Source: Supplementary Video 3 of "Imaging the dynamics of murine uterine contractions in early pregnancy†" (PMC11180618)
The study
The authors film whole mouse uteri ex vivo and turn the recordings into maps of position against time, to measure muscle contractions in the estrous cycle, in early pregnancy and in Lpar3 mutants.

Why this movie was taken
It is one of the recordings from the non-pregnant cycle, here a uterine horn at the estrus stage (staged by vaginal smear). The uterus carries the mTmG reporter, so its cells express membrane tomato (red). It was pinned at both ovaries and the cervix in a dish of PBS and filmed under a fluorescence stereo microscope; videos were cropped to one horn and contrast was adjusted. The authors read a local rise in tomato intensity as contraction and a fall as relaxation or stretch; they also follow the distance between the upper and lower edges. Images were taken every 200 ms for 5 min; the file shows about one frame per second, with a printed clock. Scale bar 1 mm. The frames do not label the oviduct and cervix ends.

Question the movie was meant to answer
Does the horn contract spontaneously at estrus, and if so, where and in which direction does the activity travel?

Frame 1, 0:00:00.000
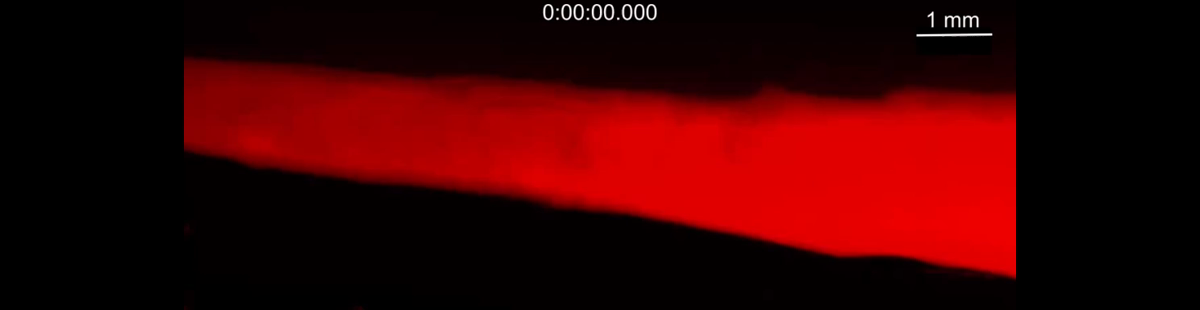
The uterine horn is a muscular tube: an endometrium lines its lumen, wrapped by inner circular and outer longitudinal smooth muscle. Circular fibres narrow the tube and longitudinal fibres shorten it. In uterine muscle generally, spontaneous depolarisation opens voltage-gated calcium channels, calcium drives actomyosin shortening through myosin light-chain kinase, and gap junctions pass the excitation from cell to cell. Ovarian steroids tune this excitability, and estrus follows the preovulatory estrogen peak. Removed from the animal and placed in PBS, the horn has lost central nervous and circulating hormonal input, so any rhythm should arise mainly within the tissue. The recording asks whether it does, and which way it travels.

Membrane tomato marks cells throughout the wall, so its local density can report muscle shortening. At this instant the horn tapers smoothly from about 2.4 mm wide to 1.2 mm, with no sharp constriction ring. The narrow half carries less tomato signal, which fits a thinner or lengthwise-stretched wall rather than tight circular contraction, though uneven illumination could contribute. Faint mottling midway may be uneven muscle tone or wall folds. The wide half is near saturation, so its width will be the safer readout there. One frame cannot separate resting shape from contraction already under way.

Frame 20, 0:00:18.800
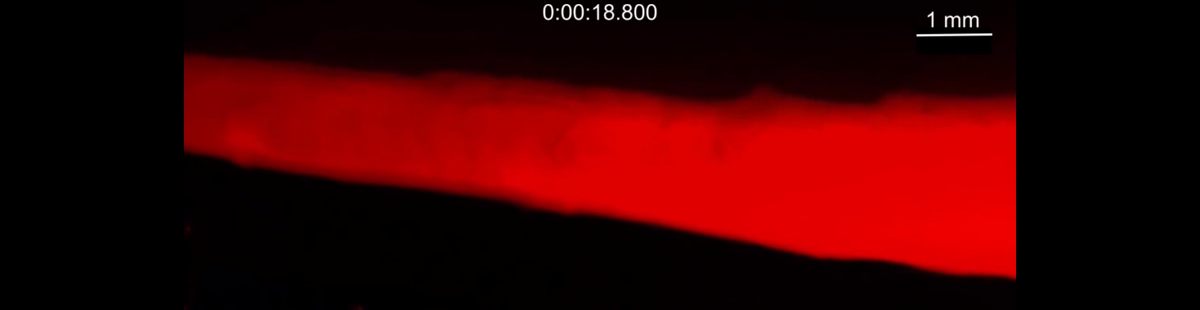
The horn's longitudinal muscle is probably developing slow, uneven tone, without a visible constricting wave. The horn moves mainly along its axis: the notch on the lower border of the wide half creeps toward the narrow end by about a quarter of a millimetre over 19 seconds, the mid-horn crease follows, and a bright spot near the narrow end shifts less. The upper border of the wide half also moves less, so the wall is not simply sliding as one piece.

With ovaries and cervix pinned, longitudinal shortening toward or beyond the narrow end would draw this segment along while stretching tissue behind it. Relaxation of the wide half, or passive settling and rotation on the pins, could look similar.

By 18.8 s, faint crosswise bands have appeared in the narrow half, probably folds from mild axial shortening or patchy circular-muscle tone. Overall width barely changes, so these bands are not a strong circular contraction, and no direction of propagation can yet be assigned.

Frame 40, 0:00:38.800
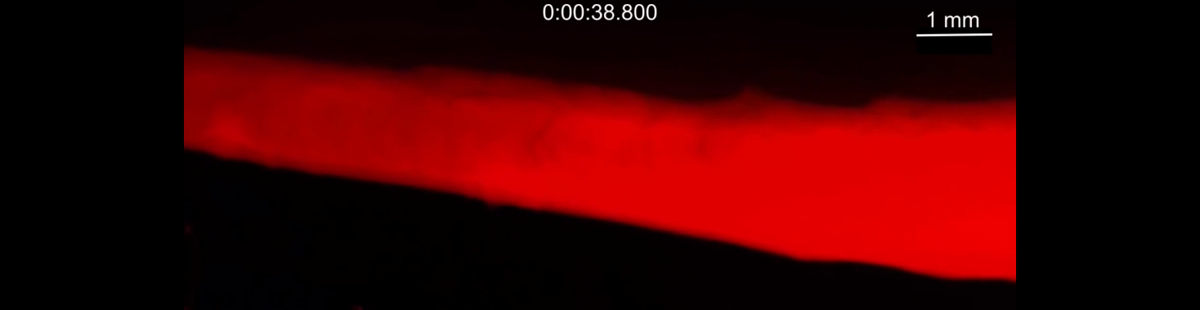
The horn still creeps along its axis rather than narrowing in a ring, and late in the interval longitudinal shortening probably begins on the lower side of mid-horn. The upper-border knob, the lower notch and the mid-horn crease all move about 0.2 to 0.3 mm toward the narrow end at a fairly steady pace. Part of this is shared translation, but the lower wall still leads: markings there advance 0.25 to 0.3 mm, against roughly 0.2 mm near the upper border, so the pull remains uneven around the tube.

On top of that drift, a small bulge sharpens on the lower mid-horn border after about 35 s, and strong tomato signal reaches further into the narrow half there. Bunching of tissue by longitudinal fibres would produce both, although rolling of the wall could too. The narrow end shifts sideways by slightly less than 0.1 mm without narrowing, consistent with bending under one-sided longitudinal pull. Direction of propagation is still unresolved, since tissue displacement is not the same as spreading excitation.

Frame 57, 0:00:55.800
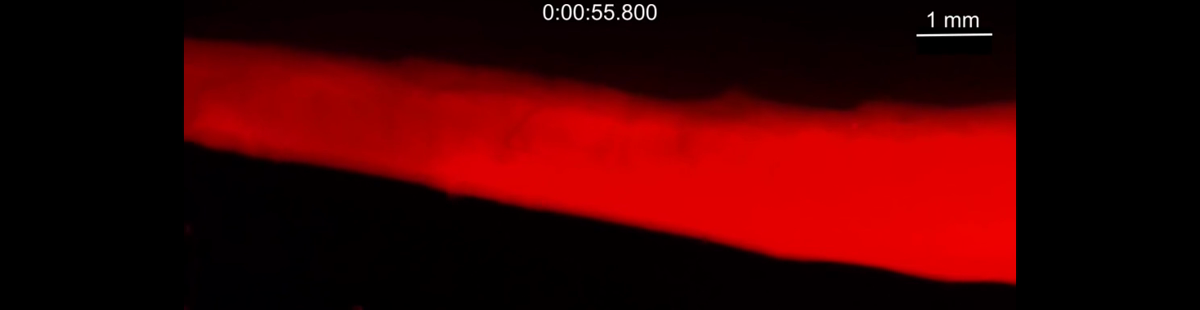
The lower wall on the narrow side of mid-horn is probably shortening under longitudinal muscle and drawing tissue out of the wide half. Two wall markings there approach each other by about a tenth in 17 s, while the tissue between the mid-horn crease and the next dark line in the wide half stretches by a few per cent. Local compression beside local stretch is hard to explain by translation alone.

The small bulge on the lower border moves about 0.5 mm toward the narrow end, faster than the wall beside it, which advances 0.25 to 0.35 mm; the bright spot near that end moves only about 0.15 mm. The bulge is therefore probably a fold at the edge of the shortening tissue rather than a fixed point. The upper wall advances less, and the narrow end swings another 0.1 mm sideways, so the pull looks one-sided, though rolling may contribute. Tomato signal rises along the lower wall just behind the bulge, partly because brighter tissue is carried in.

The tube widens slightly here instead of narrowing, as expected from axial shortening, so there is no circular constriction. The wall creeps at only 0.01 to 0.02 mm/s, closer to developing tone than to a twitch.

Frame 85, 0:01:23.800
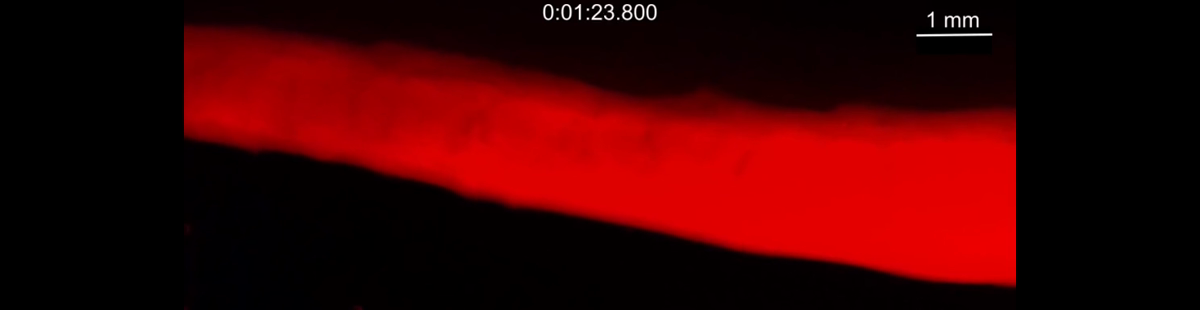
The zone of longitudinal shortening now passes along the lower wall from mid-horn toward the narrow end. The wall segment next to mid-horn reaches its shortest length at about 70 s, roughly a fifth below its starting length, and then stops shortening. Segments nearer the narrow end continue to compress through 84 s. This staggered order is what a slowly spreading contraction would give, and it is the first sign of direction.

Tomato signal supports it. The lower wall beside mid-horn brightens by about 15% and levels off by about 78 s, with a weaker rise nearer the narrow end. Denser tissue after contraction fits, although brighter tissue carried in contributes. The mid-horn crease moves nearly 0.6 mm toward the narrow end and the upper knob only 0.4 mm, so the tissue between them is stretched by about 6%.

From about 70 to 75 s the lower border puckers on both sides of the old bulge, which flattens by 83.8 s, so the bulge was a transient fold. The narrow end widens by about 0.1 mm and swings another 0.1 mm sideways; it does not constrict. Longitudinal rather than circular fibres therefore probably do most of the work. Rolling could still explain part of the brightening.

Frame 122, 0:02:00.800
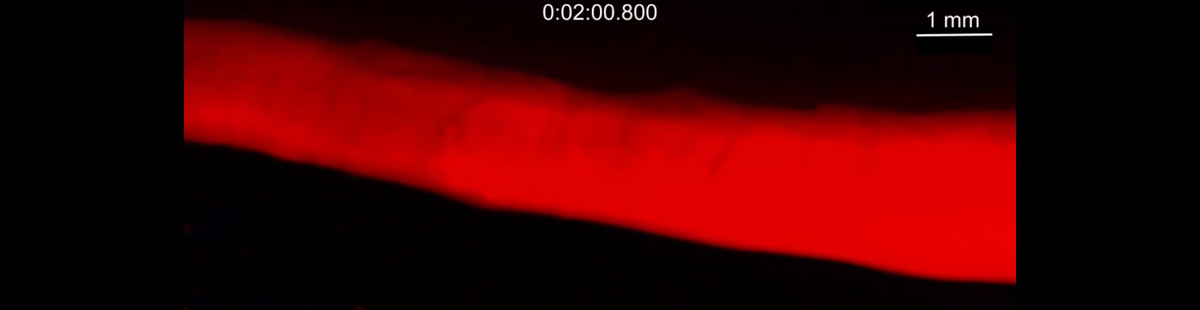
The contraction reaches the narrow end while the wall behind it lets go. Beside mid-horn, the segment that shortened first lengthens again almost to its starting length, and tomato signal along its lower wall falls by about a tenth. Nearer the narrow end, wall segments are still shortening and the lower wall brightens by about a tenth, reaching its highest level at about 120 s. Relaxation behind a moving zone of shortening explains both changes better than loss of tone in the whole narrow half; calcium falling and myosin light chain being dephosphorylated would be the usual cause, but neither is measured.

Creep toward the narrow end slows from about 0.015 mm/s to zero at about 119 s. The upper knob moves 0.33 mm over the interval and the mid-horn crease 0.23 mm, so the tissue between them gives back some slack. The narrow end widens by about 0.1 mm, again pointing to axial shortening rather than a circular ring, and the lower puckers near mid-horn smooth out. Between about 110 and 114 s the narrow end also jerks sideways by about 0.04 mm, which could be a small slip on the pins. Rolling may add to the brightness changes, but it would not by itself make one segment lengthen while its neighbour shortens.

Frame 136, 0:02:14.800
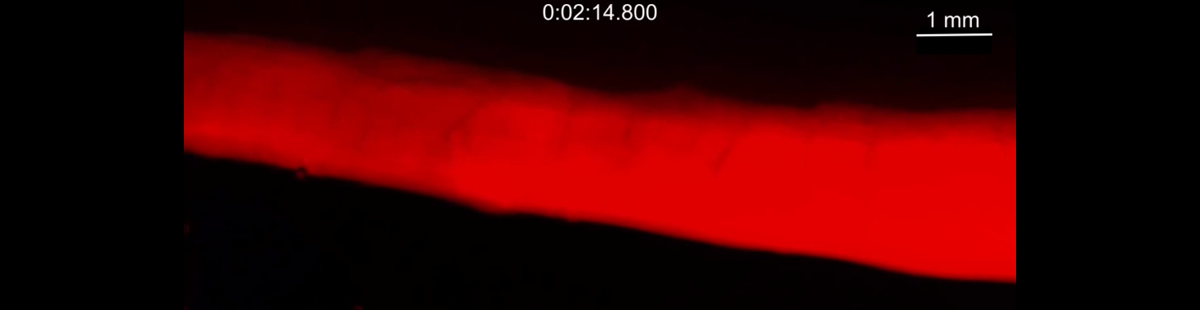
The horn now recoils: the narrow half relaxes from its shortened state and swings back toward its lower side. Wall markings in the narrow half and the mid-horn creases retreat by 0.05 to 0.1 mm toward the wide half, at up to 0.006 mm/s, while the upper knob stays within about 0.02 mm. The turn from creep to recoil happens within a few seconds along the whole tracked length. A sudden drop in longitudinal tension, shared mechanically by the tube, would do this; a relaxation front passing along the wall would be staggered.

Both borders of the narrow end move together by about 0.15 to 0.2 mm, undoing much of the earlier swing, with little change in width. Tomato signal at that end has stopped rising and starts to dim, as expected if the contracted wall lengthens. The wide half hardly moves, so the horn hinges near its middle.

Small puckers return on the lower mid-horn border, which fits local slack or renewed shortening there. Settling or slipping between the pins could produce the same recoil. Circular muscle gives no sign of contracting. The tiny round body appearing at the lower border is probably debris or a bubble, not a wall fold.

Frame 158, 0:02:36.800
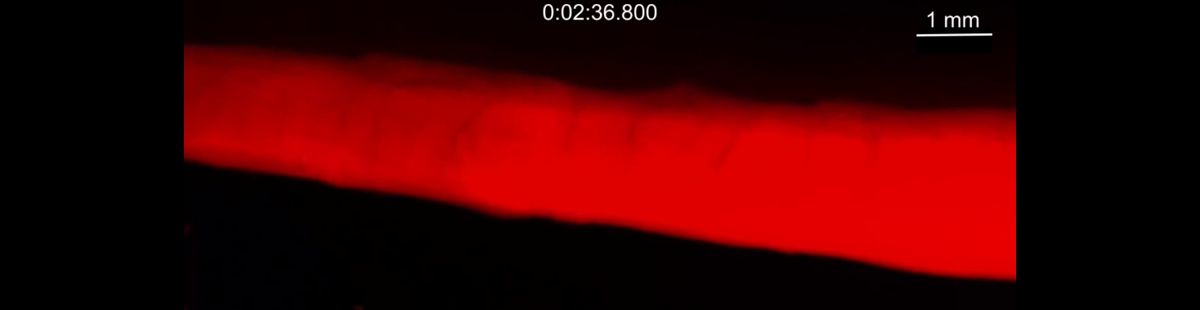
The narrow half of the horn keeps relaxing: it recoils toward the wide half, dims at its far end and continues to swing toward its lower side. Wall markings retreat by a further 0.1 to 0.15 mm in the narrow half and less near mid-horn, while the upper knob stays put, so the recoil fades toward the wide half. Its speed drops from about 0.006 to below 0.002 mm/s by the end of the interval. Tomato signal along the lower wall of the narrow end falls by several per cent, and the end narrows by about 0.05 mm, the reverse of what it did while shortening. Both borders of the narrow end shift together by a further 0.1 to 0.15 mm, mostly in the first half of the interval.

Fading tension toward the narrow end explains these changes. Nearer mid-horn the lower wall instead brightens by about a tenth, partly because brighter tissue is carried back, and a segment there shortens slightly, so some tone may be returning on that side. A small step also forms and persists on the narrow half's lower border, consistent with a local fold or uneven muscle tone. The horn covers the round body as it moves, supporting debris. No constriction ring appears.

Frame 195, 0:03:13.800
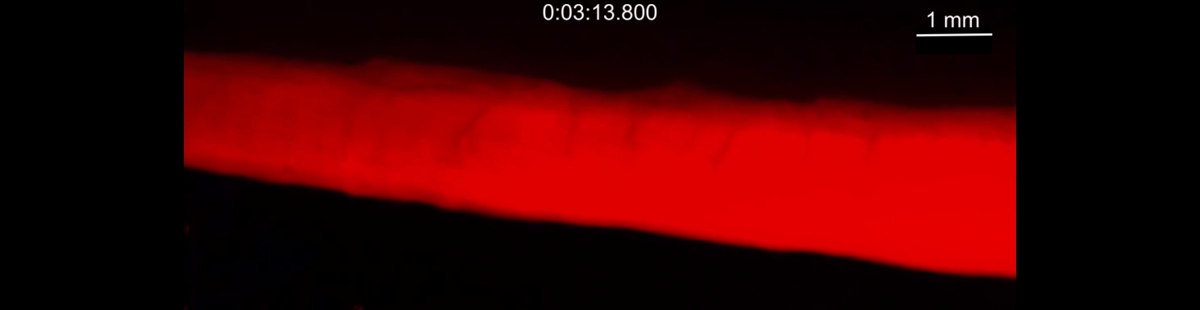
The narrow half of the horn probably shortens along its lower side, near mid-horn, as longitudinal fibres there gain tone. The step on its lower border moves about 0.2 mm toward the wide half, mostly in the first 20 to 25 seconds, while the mid-horn creases and upper knob hold still. The lower wall is therefore displaced relative to the upper, which goes beyond the general retreat I described last time.

Tomato signal strengthens along the lower strip of the narrow half, and by about 182 s a second small step appears between the first and mid-horn as the old bulge flattens. Bunching of shortening tissue would explain both, though rolling could bring brighter wall into view and shift the border the same way.

The narrow end swings a further 0.1 mm and stops by about 176 s, its width still unchanged, so circular muscle again shows no constriction. Two steps appearing in turn are too little evidence for a direction of propagation.

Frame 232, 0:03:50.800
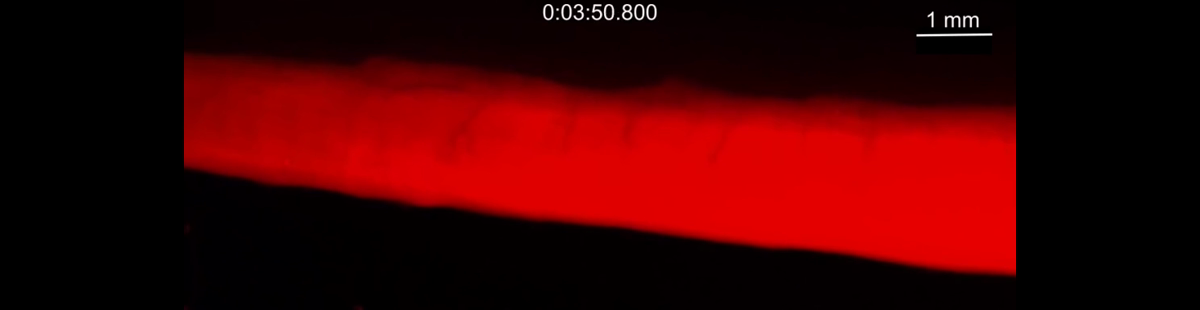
The narrow half of the horn probably keeps up a low, patchy longitudinal tone along its lower side, while the wide half stays mechanically quiet. The lower border of the narrow half carries another shallow pucker closer to the narrow end by about 206 s, and the step nearest mid-horn then rounds into a broader bulge, displaced about 0.2 mm toward the narrow end. The older step between them softens. Mid-horn creases and the upper knob shift less than 0.1 mm the same way, so the lower wall again moves more than the upper.

Beside the bulge, wall markings draw together by several per cent and tomato signal rises gradually by about 4%. Both fit local muscle shortening, although rolling or passive buckling of a slack wall would reshape the border too. Width changes little and the rise is slow, without a pulse that spreads; saturation would hide one in the wide half. The puckers have appeared on either side of the first step, not in sequence along the horn, which argues against another travelling wave in this interval.

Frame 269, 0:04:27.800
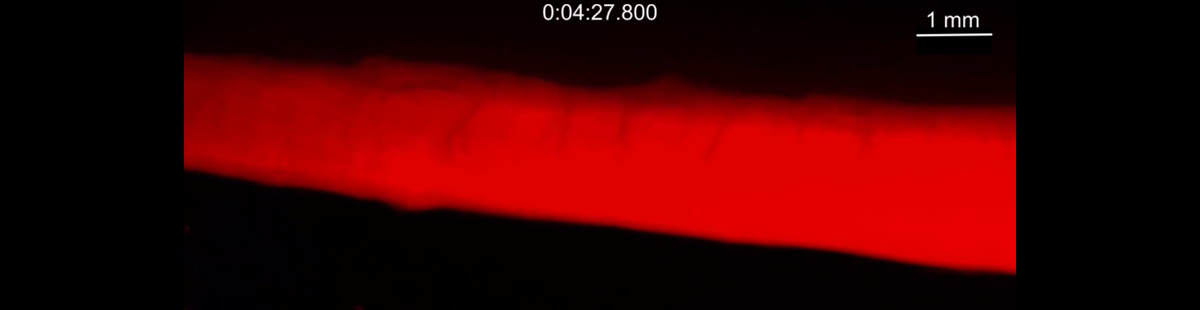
The narrow half of the horn probably gains local longitudinal tone along its lower wall next to mid-horn, while the rest stays nearly still. The broad bulge there advances another 0.2 to 0.3 mm toward the narrow end, mostly in the first 20 seconds, then stays in place and becomes a steeper fold. The upper knob and mid-horn creases move less than 0.1 mm, so the lower wall again shifts relative to the upper.

Strong tomato signal spreads through the tissue beside the bulge and remains, as expected if muscle is bunching and thickening the wall. Rolling could expose brighter wall and move its outline too, and an edge fold need not mark one fixed piece of tissue.

The fold persists instead of relaxing within seconds, so it looks more like sustained tone or passive buckling than a phasic contraction. Its slow travel is not evidence of spreading excitation: no constriction or brightening runs on into the narrow end, whose width is nearly unchanged.

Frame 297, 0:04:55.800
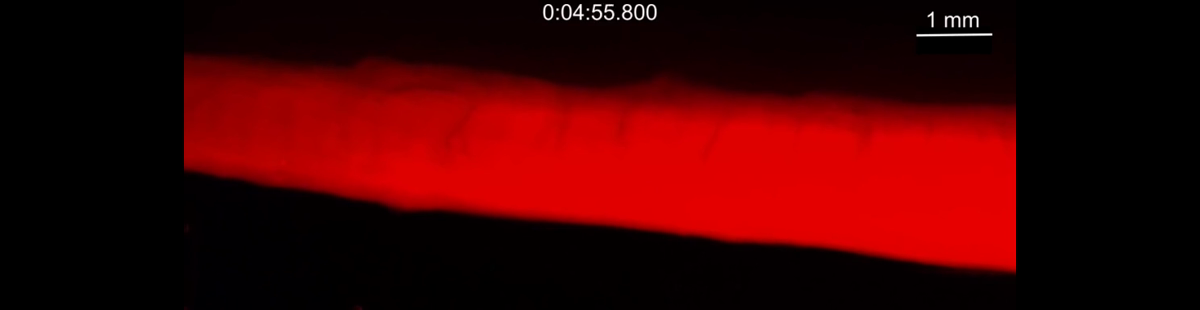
The horn stays mechanically quiet, and the tone or buckling that raised the lower fold near mid-horn probably eases only partly. The fold keeps its place but becomes shallower, mostly in the second half of the interval. The mid-horn creases barely move, and the upper knob shifts less than 0.1 mm toward the narrow end. Crosswise bands in the narrow half look slightly clearer and tomato signal there dips a little, which fits slight stretch or wall folding better than contraction. A very small step appears on the lower border of the wide half, too slight to show a contraction there.

After almost five minutes, this horn has shown one slow wave of longitudinal shortening that ran from mid-horn toward the narrow end during the first two minutes, a recoil, and then patchy folding of the lower wall. No second wave and no constriction ring followed. That suggests spontaneous activity that is sparse rather than absent, perhaps limited by pacemaking or cell-to-cell coupling, neither of which is measured here. Much of the shortening has not been given back, so tone or slow viscoelastic settling remains. Small contractions hidden by saturation in the wide half cannot be excluded.

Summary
The uterine horn is a muscular tube of outer longitudinal and inner circular smooth muscle (PMC7237439). Isolated in PBS, this horn made one slow wave of mainly longitudinal shortening. Shortening began on the lower side of mid-horn at about 35 to 55 s. The segment there was about a fifth shorter at 70 s and had almost regained its length by 121 s. Segments nearer the narrow end kept shortening until about 120 s. Tissue crept toward that end, fastest (0.015 to 0.02 mm/s) at about 45 to 75 s, and the upper knob moved about 1.2 mm. At about 119 s creep reversed along the whole horn; tissue recoiled 0.1 to 0.2 mm and the narrow end swung back sideways until about 177 s. Afterwards the lower wall near mid-horn bunched again and stayed folded.

No constriction ring appeared. At the narrow edge of view the horn widened from about 1.2 to 1.6 mm by 121 s, then fell to about 1.5 mm; at the wide edge it narrowed from about 2.4 to 2.15 mm. Incoming tissue, axial shortening and rolling can all change width.

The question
Yes, probably: the horn contracts once without an applied stimulus, along its lower wall, and the activity travels from mid-horn toward the narrow end (compare 0:38.8, 1:09.8, 1:23.8 and 2:00.8). Three signs agree: segment shortening is staggered in that order, mid-horn re-lengthens while the wall ahead still shortens, and lower-wall tomato peaks beside mid-horn at about 75 s and at the narrow end at about 120 s. The front moves at roughly 0.03 to 0.06 mm/s. The authors' caption describes one contraction moving toward the oviduct, so the narrow end should be the oviduct end, although the frames do not label it. The second bunching, about 177 to 268 s, stayed local. Tissue transport and rolling affect the tomato signal, saturation hides the wide half, and one horn cannot represent estrus; the authors' other estrus recording is captioned as having no directional bias.

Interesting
First, the shortening front was staggered over about 50 s, yet recoil began within a few seconds everywhere. The reversal may be passive, as tension drops or a pin slips, rather than a travelling relaxation. Confidence is moderate; force sensors at both pins with calcium imaging would test it.

Second, the front is far slower than the electrical slow waves of 1.6 to 5.4 mm/s recorded in living non-pregnant rats (PMC10973447). Species and preparation differ, but it may be recruitment of tone rather than conduction of one action-potential burst. Confidence is low; electrodes or calcium imaging along the horn would decide.

Third, transverse dark lines about 0.9 to 2 mm apart lie beneath the upper border. Some are visible from the start, and all are distinct by 2:14.8. They may be vessel branches entering from the mesometrium, or wall folds. Their spacing changes little from 2:14.8 to 4:55.8 while the lower wall bunches, so the lower wall may carry the late tone or buckle. I am fairly sure of the spacing, unsure of the cause; an endothelial label would identify them. Only part of the early shortening was given back, which leaves tone or viscoelastic settling. Calcium-free solution or nifedipine should abolish calcium-dependent tone but leave settling.

